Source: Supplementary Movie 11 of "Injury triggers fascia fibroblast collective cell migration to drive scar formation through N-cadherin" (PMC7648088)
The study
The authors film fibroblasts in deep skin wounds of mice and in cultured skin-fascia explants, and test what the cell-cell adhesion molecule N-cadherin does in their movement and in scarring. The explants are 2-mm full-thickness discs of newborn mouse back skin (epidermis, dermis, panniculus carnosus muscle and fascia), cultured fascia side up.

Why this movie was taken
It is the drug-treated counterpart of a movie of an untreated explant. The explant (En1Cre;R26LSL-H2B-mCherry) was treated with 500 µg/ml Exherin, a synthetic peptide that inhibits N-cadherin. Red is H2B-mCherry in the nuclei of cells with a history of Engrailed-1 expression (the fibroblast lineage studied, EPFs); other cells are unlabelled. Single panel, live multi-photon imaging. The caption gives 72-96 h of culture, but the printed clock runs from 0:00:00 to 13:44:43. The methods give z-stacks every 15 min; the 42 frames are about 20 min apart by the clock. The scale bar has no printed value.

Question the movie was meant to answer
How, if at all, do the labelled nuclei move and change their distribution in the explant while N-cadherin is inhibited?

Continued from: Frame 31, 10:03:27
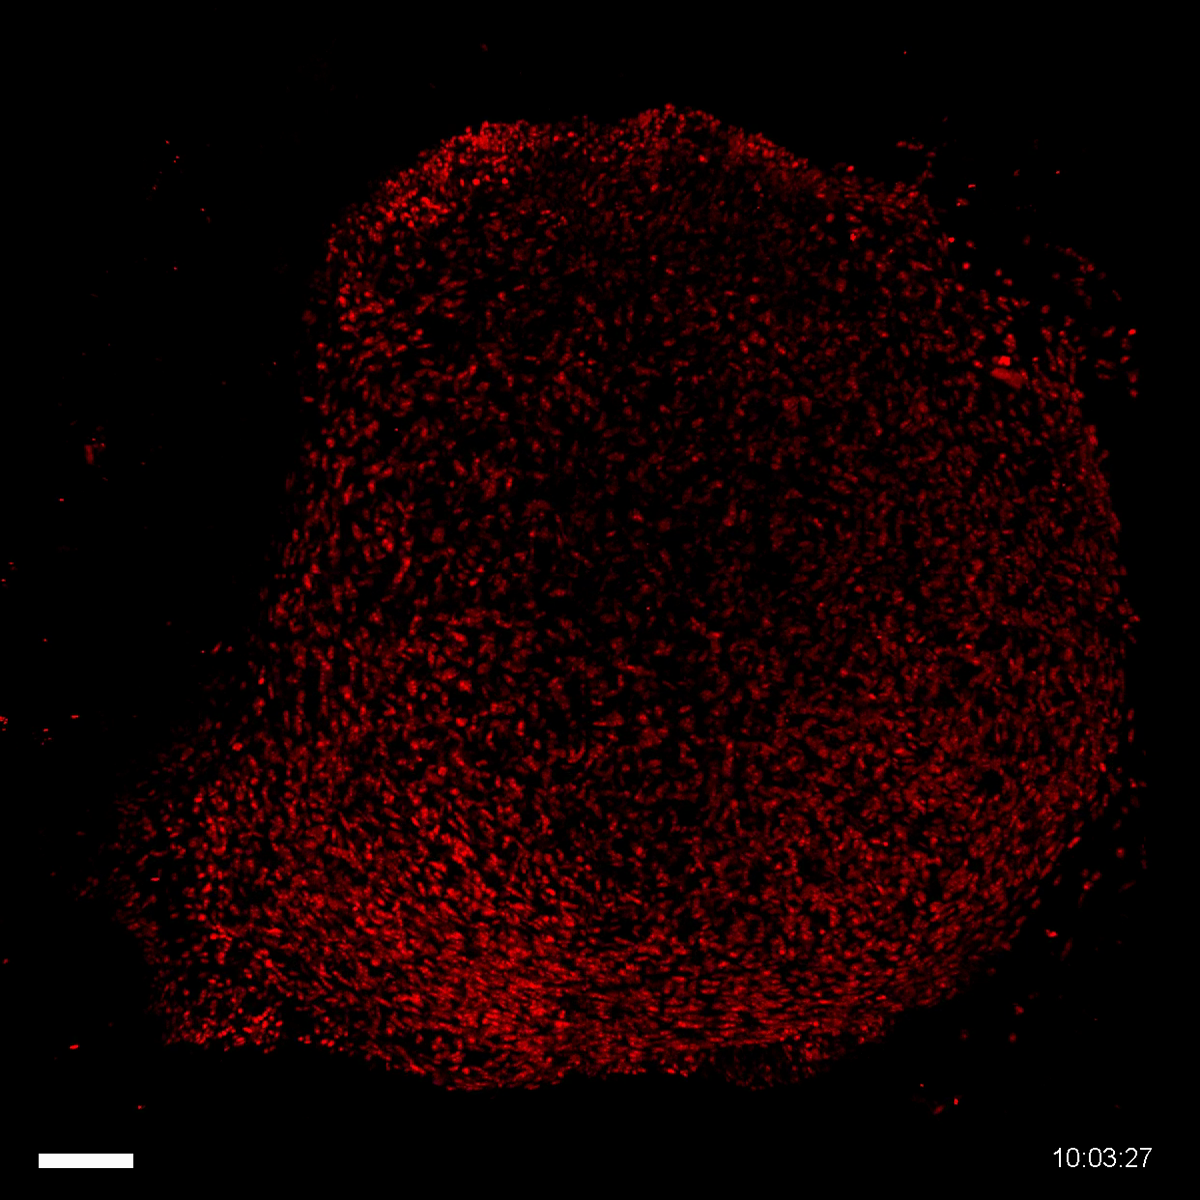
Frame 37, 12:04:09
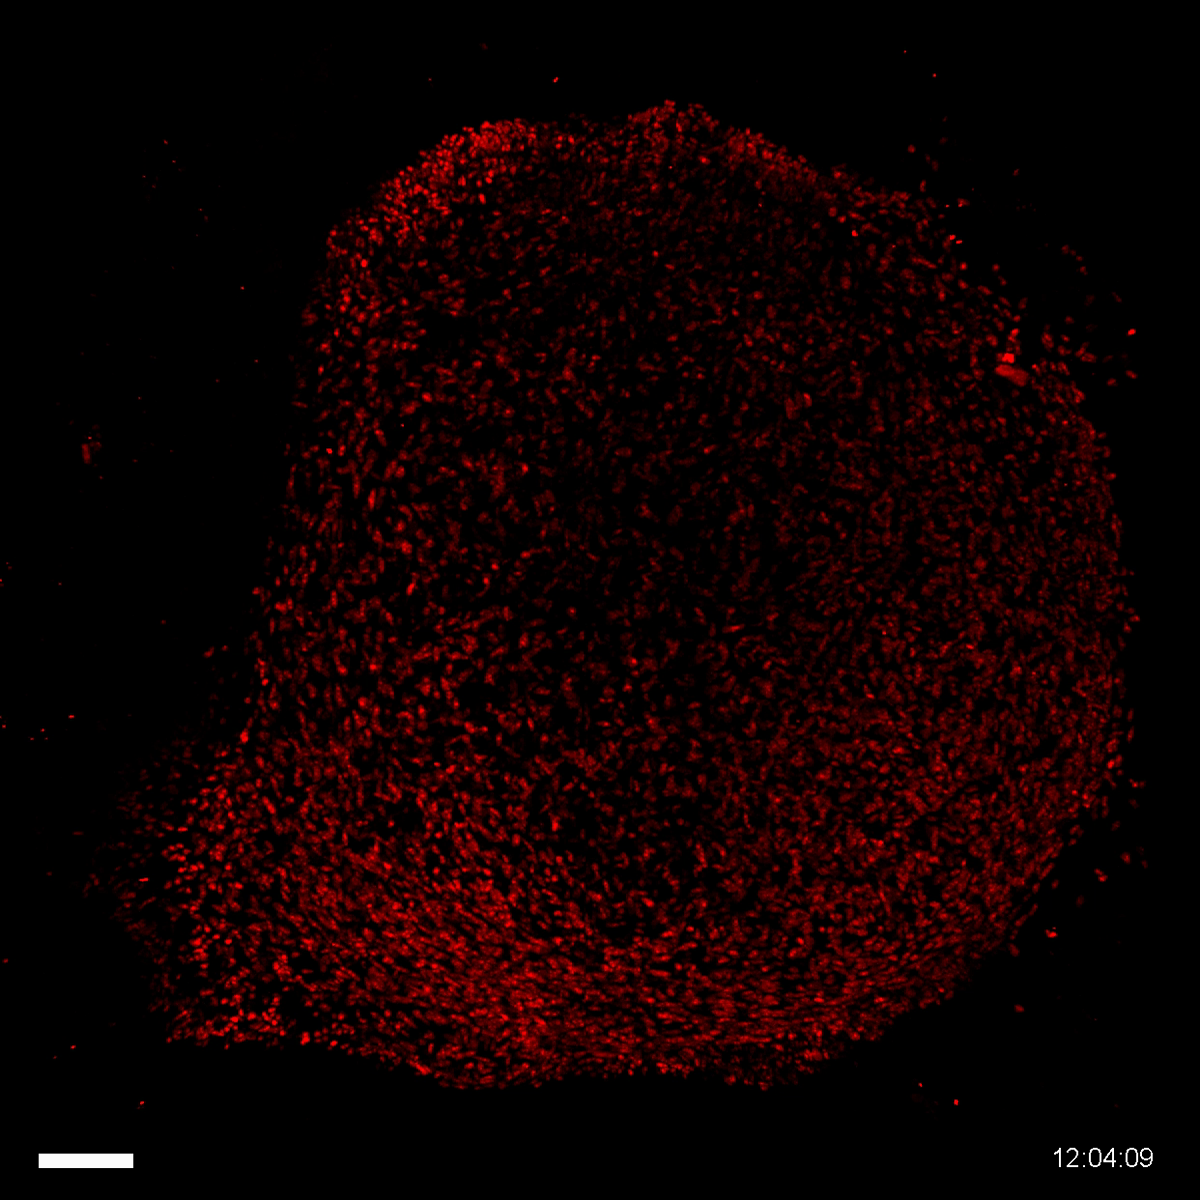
The EPFs on the flank above the corner jump inward, and then the whole movement fades. Between 10:43 and 11:03 nuclei just inside that flank shift by about a tenth of the scale bar in one step, after barely moving in the step before, and the shift weakens toward the centre. The nuclei at the outermost edge do not follow and end slightly farther out. A taut layer probably slipped or partly gave way there and recoiled, as may have happened at the corner. A jolt of the whole specimen is unlikely, because the rest of the disc hardly shifts.

In the dense zone, obliquely aligned nuclei keep moving in from the corner side at first, then slow almost to a stop by 12:04. The main concentration broadens a little but remains narrower than at the start, so the earlier gathering is not undone. Beside the corner, small rounded nuclei persist, and the nucleus-poor gap stays partly open. These cells have neither rejoined their elongated neighbours nor visibly fragmented, which weakens the case for widespread death. The centre remains sparse and creeps slowly away from the dense margin. Slowing would fit lost anchorage, spent contractility or progressive drug effect.

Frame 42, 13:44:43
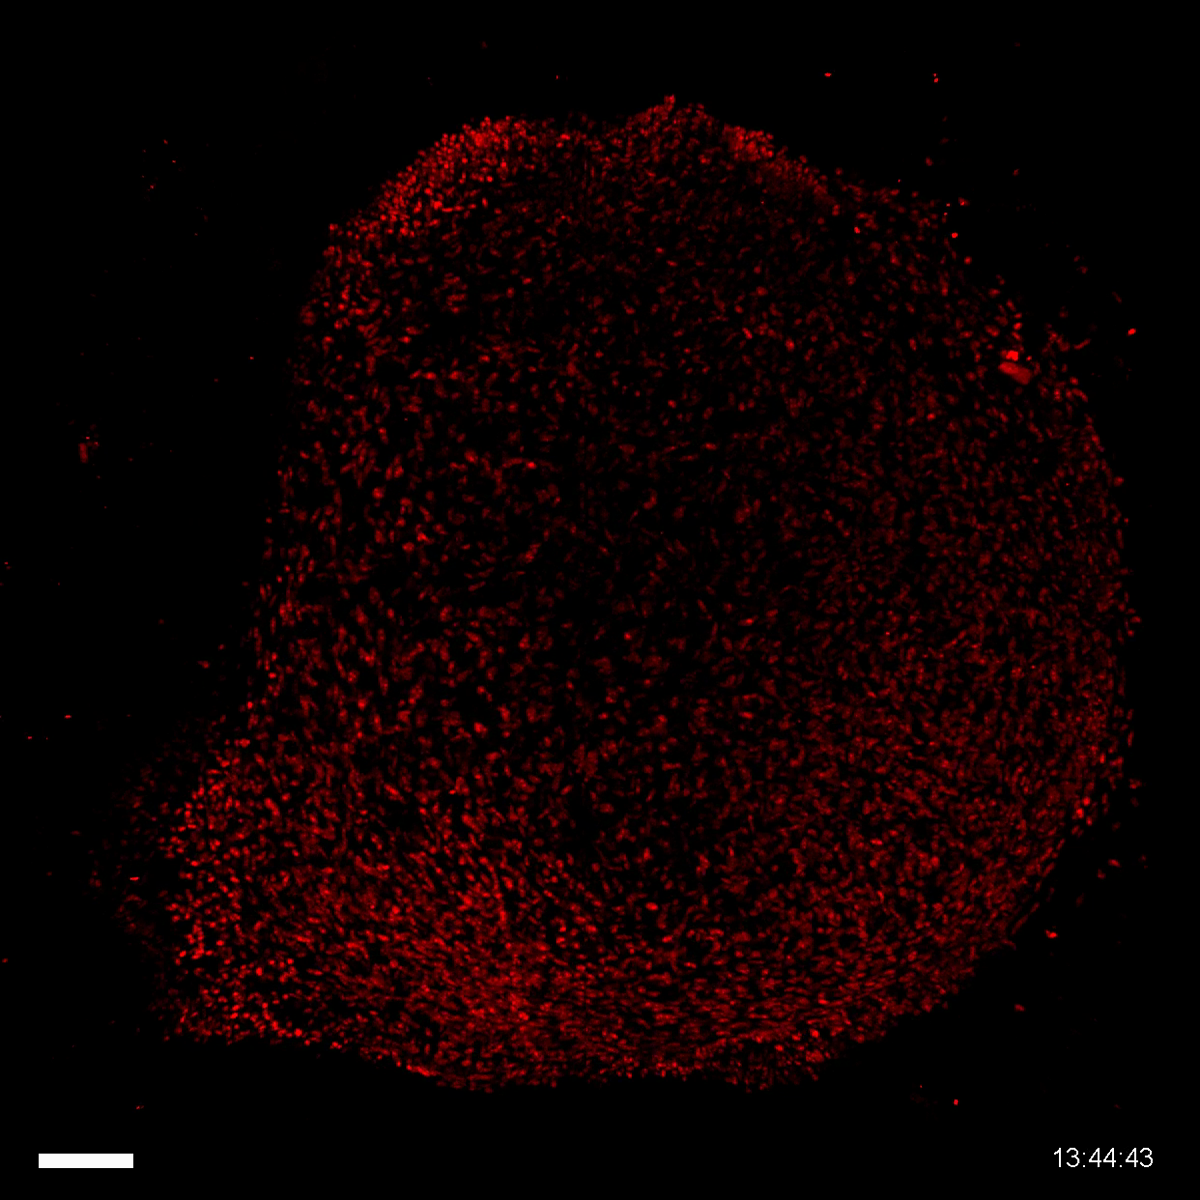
The inward movement of the EPFs has stalled. In the dense zone nuclei no longer share a direction, and their net shift over these hundred minutes is small enough to be mostly uncertainty in locating them. Only the sparse central cells still creep slowly away from the dense margin. The outline barely moves, so strong contraction is no longer under way. The concentration near the middle of the dense margin stays narrower than at the start, even though its edges look diffuse. Small rounded nuclei persist beside the corner and along the flank above it, without visible fragmentation. Much of the disc has lost about half its signal since the start, probably from bleaching or depth, so apparent thinning in the centre is not evidence of cell loss.

Over nearly 14 hours the layer beside the corner moved inward by up to about one scale bar and packed locally against the middle of the margin, but the disc as a whole did not gather. Integrin-matrix contacts probably carried this movement, perhaps with residual cell-cell adhesion; whether N-cadherin inhibition limited it must come from the untreated explant.

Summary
Fascial EPFs crawl on and pull against matrix through integrins and actomyosin, and N-cadherin can couple neighbours so that they move as a group. In this Exherin-treated explant the EPFs still moved collectively, but on one side only. From 0:00 nuclei beside the corner and along the dense margin flowed inward together, about a fifth of a scale bar in the first two hours and about half that per two hours until 8:02. Around 6:00 a curved band of aligned cells formed against the anchored corner tip. From about 8:20 the layer sped up and pulled off the tip, leaving a gap and small rounded nuclei. Between 10:43 and 11:03 the adjoining flank jumped inward, and by 12:04 the flow had almost stopped. The dense margin drew in by about a quarter of a scale bar, mostly before 8:00. The sector between the corner and the middle of the margin lost about a third of its area, and the concentration there narrowed, while the far rim stayed nearly still and the centre remained sparse. Matrix pulling probably drove the flow, with whatever cell-cell adhesion remained.

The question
The labelled nuclei show sustained directed travel in the corner and dense margin, up to about one scale bar, but no tissue-wide aggregation. The frames from 0:00 to 12:04 carry the flow; those at 8:43-10:03 show it breaking from the corner, and 13:44 shows it stalled. In the untreated explant of the same culture window, nuclei converge from almost all sides on one central focus: the middle region shrinks to about two fifths of its area, neighbours agree more closely in direction, and the typical regional displacement is about two and a half times larger in scale bars, if both bars are equal. A review describes Exherin-treated EPFs as dispersing randomly [PMC10461395]; this movie shows weaker, one-sided collective movement instead. That fits impaired N-cadherin coupling but does not prove it: these are single explants of different shape and starting density, and junctions were not imaged. Dimming and crowding also limit counts, which did not rise where the layer compressed.

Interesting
1. EPFs still flow together under Exherin until about 12:00. N-cadherin may be incompletely blocked, other cadherins or gap junctions may couple the cells, or a contracting matrix may carry them. Confidence is high for the flow, low for its cause. Labelling matrix and membranes together, with a dose series and N-cadherin knockout, would separate these.

2. The layer speeds up as a gap opens at the corner (8:20-10:03), and the flank jumps at 10:43-11:03. Attachments may give way under tension, leaving rounded cells behind; those could also be dying, as the same peptide promotes apoptosis in some other cell types [PMC8927039]. Confidence is high for the motion, moderate for the rounding, low for cause. Laser cuts, a live caspase reporter and faster imaging would test this.

3. The crescent opposite the dense zone keeps its brightness and nuclear count while the centre loses half its signal, so it stands out without evident gathering. The loose outlying patch fades faster than the disc, mostly after 8:02. Tissue may be shifting in depth, or the patch cells may detach or die. Confidence is moderate. Deeper stacks with a constant reference label would show which.

